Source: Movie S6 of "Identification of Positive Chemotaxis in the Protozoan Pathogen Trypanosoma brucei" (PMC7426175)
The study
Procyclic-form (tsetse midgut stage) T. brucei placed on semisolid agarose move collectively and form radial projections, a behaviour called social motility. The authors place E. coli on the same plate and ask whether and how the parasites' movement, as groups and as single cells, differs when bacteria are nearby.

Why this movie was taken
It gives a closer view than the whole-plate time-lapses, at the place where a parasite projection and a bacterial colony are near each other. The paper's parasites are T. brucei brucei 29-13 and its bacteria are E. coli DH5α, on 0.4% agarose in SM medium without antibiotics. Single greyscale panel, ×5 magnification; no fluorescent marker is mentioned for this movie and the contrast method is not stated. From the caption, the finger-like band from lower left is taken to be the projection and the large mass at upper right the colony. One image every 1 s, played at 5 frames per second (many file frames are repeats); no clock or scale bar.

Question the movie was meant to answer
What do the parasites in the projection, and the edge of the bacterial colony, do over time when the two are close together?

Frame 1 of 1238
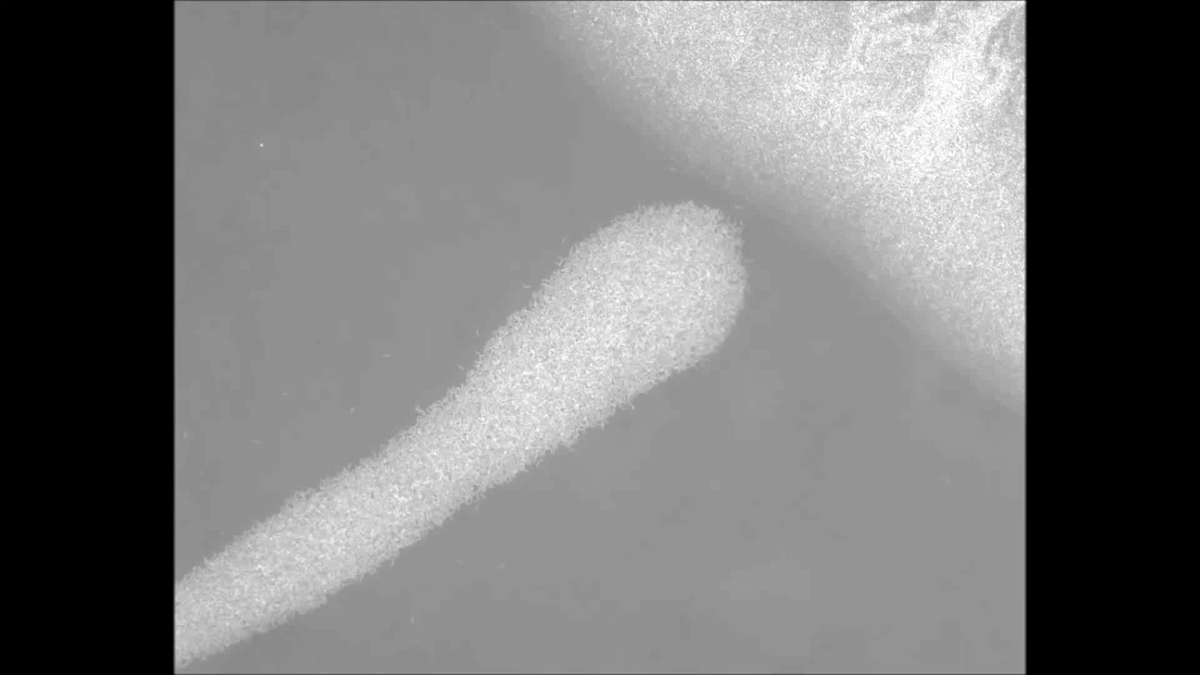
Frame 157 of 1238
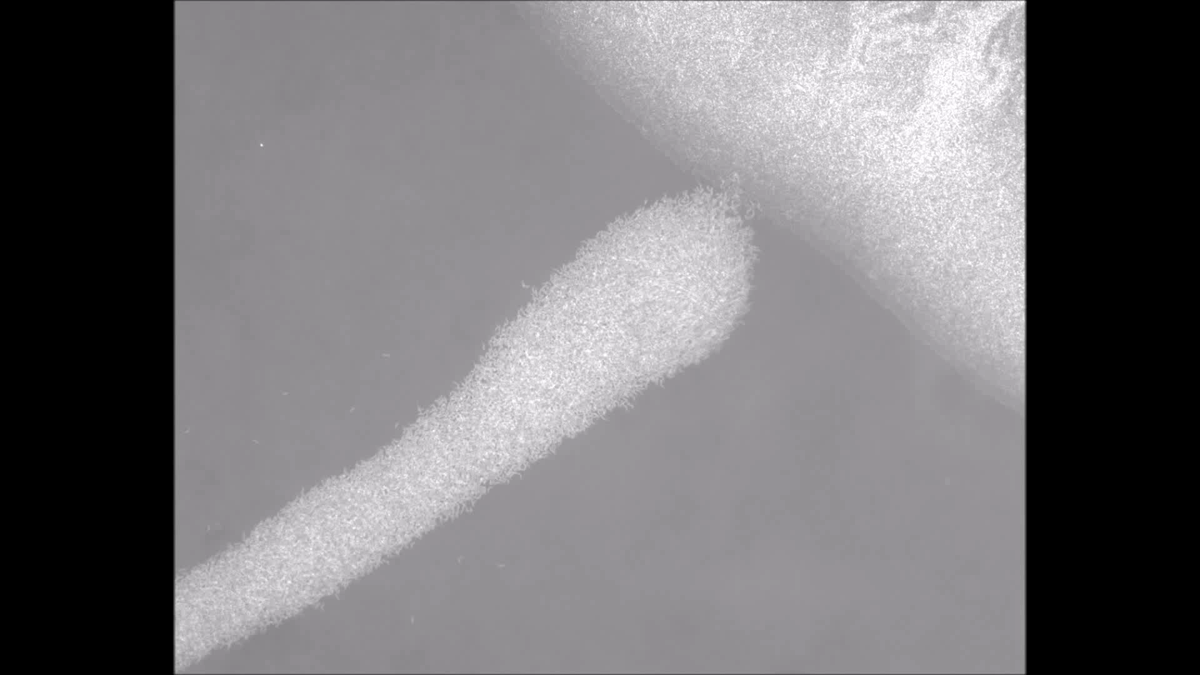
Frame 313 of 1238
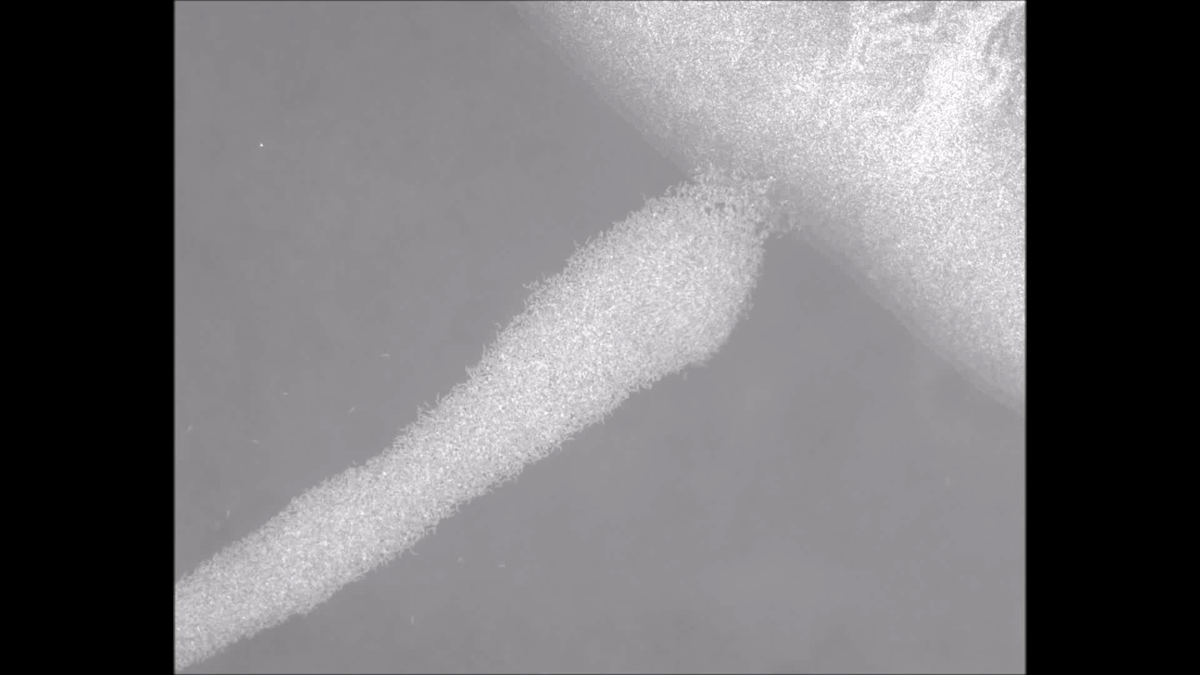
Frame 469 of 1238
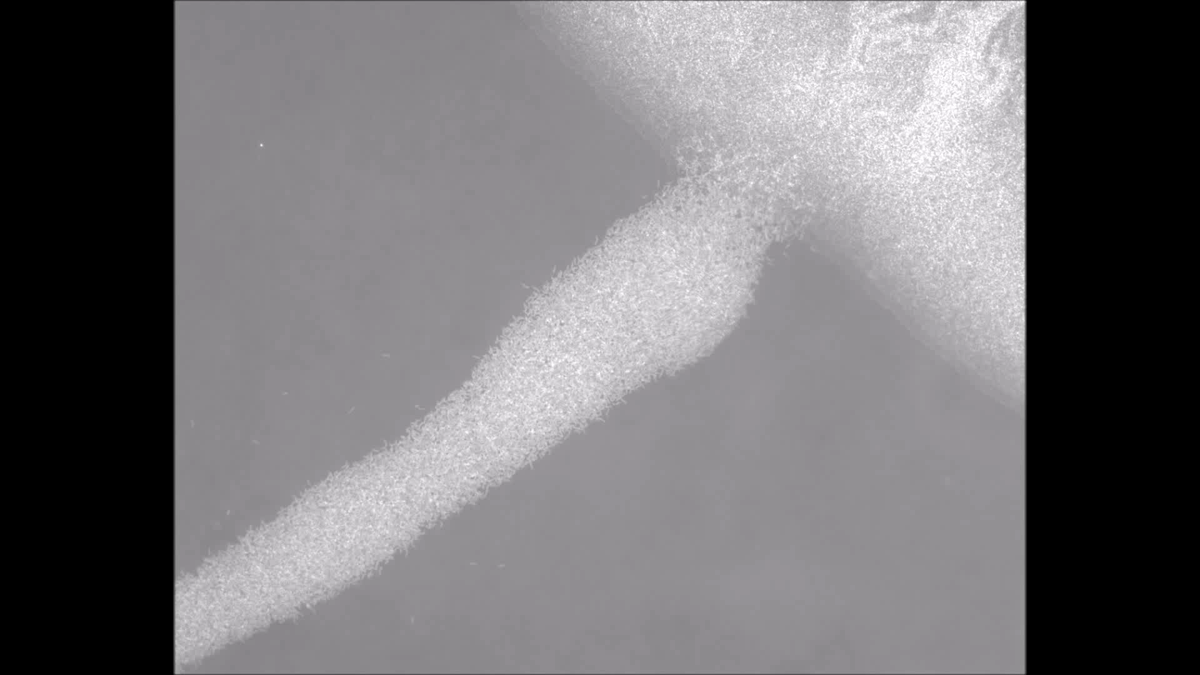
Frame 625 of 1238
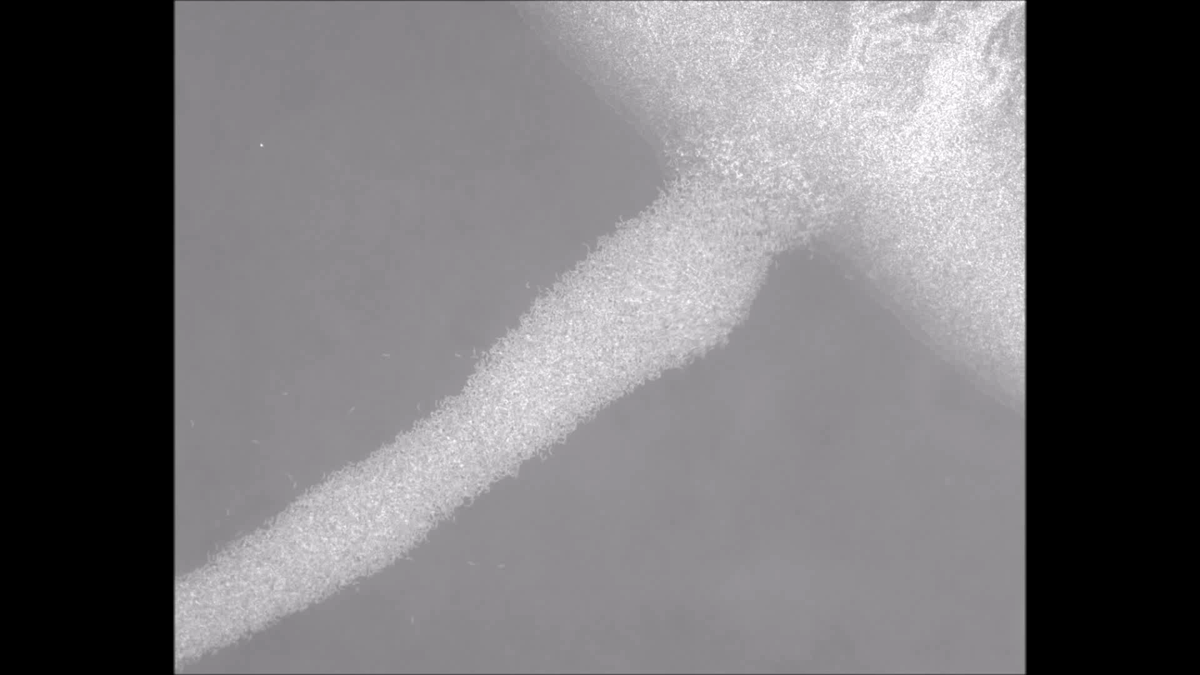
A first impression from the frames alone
Single parasites leave the packed front and cross to the colony before the group makes contact, only on the bacterial side. From frame 36 the tip frays at the corner nearest the E. coli. Lone cells lie in the gap and at the faint rim while the packed front has barely advanced, and the rest of the head margin stays closed. Procyclics in social motility normally stay inside the group's fluid boundary, so leaving it alone and in one direction is unusual. This is the only phase in which bulk flow through a merged film is not yet obvious. A bacterial attractant would explain it. A thin wet zone around the colony that lets cells escape only there is a serious alternative.

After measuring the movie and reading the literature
Lone parasites reach the bacteria before the group
Just before a finger of trypanosomes touches a bacterial colony, single parasites slip out, mostly on the side facing the bacteria; the source paper already reports these cells, and why they leave there is untested.

What cannot be settled comes first. No movie shows a projection tip up close without bacteria, or beside a sterile wet spot, so why single cells leave is untested here.

Procyclic trypanosomes on agarose advance as dense fingers. The first reader saw single cells leave a finger's tip and cross to E. coli before the group, only on the bacterial side.

The cells are real: worm-shaped, moving, on a stable stage. The packed front stood about 23 pixels from the rim at frame 37, 5 at frame 157, and had crossed by 229. The interval lasts about 20 seconds, because file frames repeat. But lone cells were already out by frame 13, one on the rim, and a faint link across the gap appears from about frame 49.

Escape is concentrated near the bacteria, not confined there. Of 13 equal stretches of margin, the one facing the colony held 102 of 294 detached spots; the next held 41. It also held 5 of the 10 lone tracks that moved, so half lay elsewhere. Per unit margin the near corner exceeded the stalk five- to sevenfold at every setting, and the rest of the head more. Near the colony, 7 of 14 tracks advanced, none retreated, one slid sideways and 6 stayed put. Geometry favours that result, and one spot left out of this count moved off the rim. These are repeated detections in one projection.

Movie S5 repeats the event before contact: 49 of 64 rough detections lay on the flank nearest the colony, and one cell can be followed by eye along a curved path to it. Plate-scale movies cannot resolve cells. Figure 4A shows loose cells at the attracted tip and none obvious at the other, one image each.

The premise that cells normally stay inside the group is too strong. "Scouts" that move out and back were described in 2010, and contact with a neighbouring group biased them; border cells in projections without bacteria were seen to pause and return. My inference is scouting with a local bias. The bias could come from the attractant, which the paper shows acts on whole projections, or from fluid around the colony. Undirected scouting alone does not fit the one-sidedness.

The source paper states the event, citing this movie: individual parasites move directly from projections into the colony just before impact. I found no count of the one-sidedness in the passages and figures examined. That small measurement is what remains; the finding itself is in print.

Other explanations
Not mutually exclusive.

1. Attractant biases single cells: about 50% as a contributor. For: diffusible attractant needing growing E. coli (Fig 2); 7 toward, 0 away; one-sided in S5. Against: half the near tracks did not advance (6 static, 1 tangential, of 14); one spot moved off the rim; lower MSD and linearity near attractant within the group; Fig 2 scores whole projections, not cells.

2. Wet skirt or joined film eases exit: about 45% as a contributor. For: stepped skirt; link above threshold from about frame 49. Against: lone cells are out before that, at frame 13, and S5 cells cross agarose with no visible bridge. An invisible film cannot be excluded.

3. The leading corner always frays: about 25% as a contributor. In S6 the near corner is also the leading tip, so the two are confounded. Against: in S5 detections favour the near flank (49) over the top of the tip (7), not length-normalised; Fig 4A's no-attraction tip shows no obvious lone cells, n=1 with different contrast.

4. Compression, drift or debris as the whole effect: under 3%. Drift at most 0.2 px, moving cell shapes. Some far spots are immobile specks, (352,409) and (525,285), which inflates the far count and so works against the enrichment.

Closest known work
Nearest: PMC7426175 (source, opened), same event in the same movie, in words. Left over: only the rates and the one-sidedness, measured here in one projection and roughly in S5.

PMC2813273 (opened): scouts move out and back; contact with a neighbouring trypanosome group biases them before merger. Same cell behaviour, different target.

PMC7987620 (opened): without bacteria, border cells pause and return inward.

PMC8807625 (opened): plate-scale pH taxis, cites bacterial attraction; no escaping single cells in passages read.

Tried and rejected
First spot count mixed immobile specks and used a wide near zone; redone in checks. First kymographs badly scaled, replaced by a check. A link in a check, (739,207) to (733,214), likely joins two cells; not used. In a check's near tracks, one apparent retreat is that link. Heading counts kept only as description because of geometric bias. S5 automatic detection missed a visible gap cell at frame 217 and marked debris near the dark spot; used only as a rough count. S5 field shifts from about frame 369 stopped longer tracking; the one full S5 crossing is followed by eye.

